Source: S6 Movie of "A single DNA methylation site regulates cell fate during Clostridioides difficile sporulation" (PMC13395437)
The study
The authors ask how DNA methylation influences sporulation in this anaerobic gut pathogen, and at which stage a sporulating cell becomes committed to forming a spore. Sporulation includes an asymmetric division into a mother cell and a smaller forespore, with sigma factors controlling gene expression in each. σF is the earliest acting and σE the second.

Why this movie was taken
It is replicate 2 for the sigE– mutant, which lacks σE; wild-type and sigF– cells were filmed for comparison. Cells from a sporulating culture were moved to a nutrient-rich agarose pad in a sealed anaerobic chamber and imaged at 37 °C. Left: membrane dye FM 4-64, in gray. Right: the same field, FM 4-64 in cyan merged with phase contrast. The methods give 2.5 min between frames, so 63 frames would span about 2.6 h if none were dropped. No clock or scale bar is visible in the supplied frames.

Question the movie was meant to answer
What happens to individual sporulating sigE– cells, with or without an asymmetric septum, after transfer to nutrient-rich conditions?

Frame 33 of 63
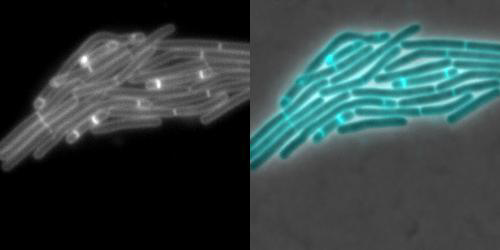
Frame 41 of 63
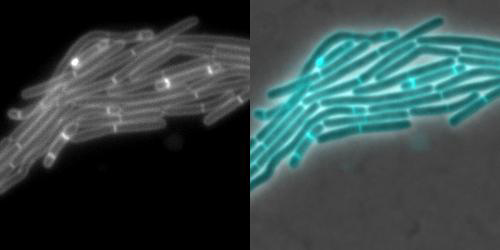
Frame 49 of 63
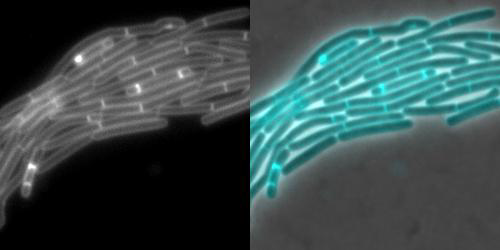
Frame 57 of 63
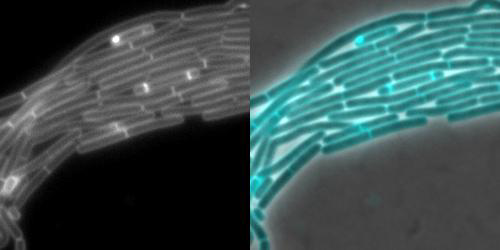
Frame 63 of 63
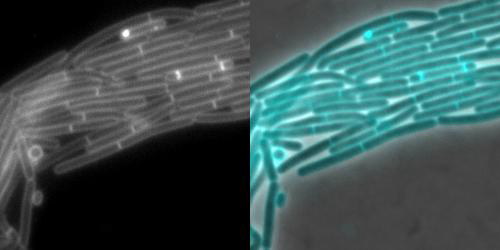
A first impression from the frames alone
An arrested middle compartment comes apart at its septa and persists as a round, membrane-bound body wider than a rod. Seen: the internal membrane signal rises. By frame 52 the inner crossband has lost its sharp bar shape, and by frame 54 the three compartments are apart. The middle one becomes an oval ring and then a circle about 1.7 rod widths across, still intact at the last frame. Inference: this looks like loss of wall constraint without immediate membrane rupture, similar to a spheroplast or L-form. Wall hydrolases at the two septa could have remained active after wall synthesis stopped. Arrest may therefore be a route to wall failure in nutrients rather than a stable dead end.

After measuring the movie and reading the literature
Blocked sporulating cells sometimes round up and fail
When sporulation-blocked C. difficile cells with a septum at each end are returned to food, the middle compartment sometimes falls apart, and in two cases seen here it became a round membrane-bound body.

What could not be tested comes first. These films carry only a membrane dye and phase contrast, so loss of wall, leakage and missing DNA are inferences. I did not count failures among single-septum or vegetative cells, so I cannot say that two septa raise the risk.

What is seen: in S6 a cell with a septum at each end stays a rod to frame 51, loses its lower crossband at 52 and is in three parts at 53. Its middle becomes a circle about 12 px across, against 6.0-6.2 px for two clean rods, and remains to frame 63. Phase contrast shows a round body too, and it is too wide for an end-on rod. Its interior is near a rod's darkness at frame 60 and paler by 63 (39 to 59).

One other film repeats the rounding. In S3, from a sigF- cell, a sphere appears at frames 20-21 as dark as its neighbour and pales from 36 to 83 by frame 40, while the neighbour stays at 29-32. This longer record favours a dying spheroplast-like body over a living L-form. In S4, also sigF-, a middle compartment bursts between frames 49 and 53 (phase 40 to 96).

The count is modest. Of seven clear two-septum cells followed by eye, four middles failed, one became disorganised and two stayed intact; two of seven made a round body. In sigE- only one of three failed. Another S6 candidate appears to lengthen and divide. Therefore 'arrest is a route to wall failure' holds for this cell at most and is not the rule in sigE-. A collapse in S5 is real, but the cell may have had one septum, so I no longer count it. WT films showed none in sampled frames, but had no matching cells.

End compartments survive beside failed middles and grow in sigF-. In the S6 cell the upper one seems longer late (about 11 px by eye to 23-27 px), but late lengths do not rise steadily and tracking through frame 53 is inferred.

Possible causes are a middle without a chromosome, as in B. subtilis, or crowding of a weakened cell; neither is tested. S12 Fig marks this cell as not resuming growth and includes the bright body, without comment in the passages read. The nearest paper opened concerns small round cells from aborted B. subtilis sporulation; membrane protrusion after wall damage is known (abstract only). This is a small new case of known kinds.

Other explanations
1. Crowding or mechanical rupture of a weakened cell: 25% as main cause. For: the S6 break coincides with sudden colony movement at frames 52-53; in S5 a neighbour pushes in at about frame 41. Against: the S3 cell roughens at the free colony edge.
2. Living wall-less cell or L-form: 10%. For: round and partly dark to frame 63. Against: the S3 sphere pales steadily; no growth or division.
3. Prophage or other lysis unrelated to sporulation: 15%. Not excluded, since failures in single-septum or vegetative cells were not counted. 
4. FM 4-64 or light damage: contributor at most; other rods in the fields grow. Not tested.
5. End-on or flattened rod: under 5% end-on (6 px expected, 12 seen). A flattened collapsed body cannot be excluded without z, about 10%.
6. Splice or scaling artefact: under 2%; the body is in both channels and followed in every frame from 53.

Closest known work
Nearest paper opened: PMC5104909 (passages read). B. subtilis small round DNA-containing cells from aborted sporulation separate and return to growth as rods. Same: compartments of an aborted sporulation separate. Differs: there the small compartment is round and alive; here the middle one rounds and fails.
Not opened, abstract only: PMC5589764, B. subtilis prophage endolysin makes wall holes, membrane protrudes and integrity is lost; nearest in mechanism. PMC4834629, explosive lysis in Pseudomonas. PMC8510167, disporic septa in B. thuringiensis spoVS1 mutant. PMC3789829, C. difficile sigma-factor mutants; the likeliest place for an earlier description and unread, so novelty is not settled.
Left as new: only the time course of rounding and paling of a middle compartment in returned C. difficile mutants (2 cells).

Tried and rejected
Corrected from my first draft: I had called the S5 right-hand event a middle compartment between two dark end compartments of the same cell. Rechecking checks, the right-hand dark oval at frames 49-53 seems to arrive from the right, and the upper band may be a boundary with a neighbouring rod. The collapse itself stands (phase 32 to 79 to 114, frames 41, 43, 53), but it may be a single-septum mother cell, which would weaken any link to two septa. Also dropped: width profiles in crowded rods (frames 42, 44, 60, 63), the frame 61 ring fit, and S6 middle-compartment phase before separation (44, 19, 21 in frames 44, 49, 52), which moves opposite to density loss and is contaminated. Automatic upper-compartment lengths do not rise steadily (26.2, 24.0, 26.0, 22.8, 27.5 px in frames 52, 59, 61, 62, 63), so growth rests on the about 11 px by-eye length in frame 1. The S6 upper-left bright clump is not a second rounding event. S7 and S8 not opened (five-movie limit).

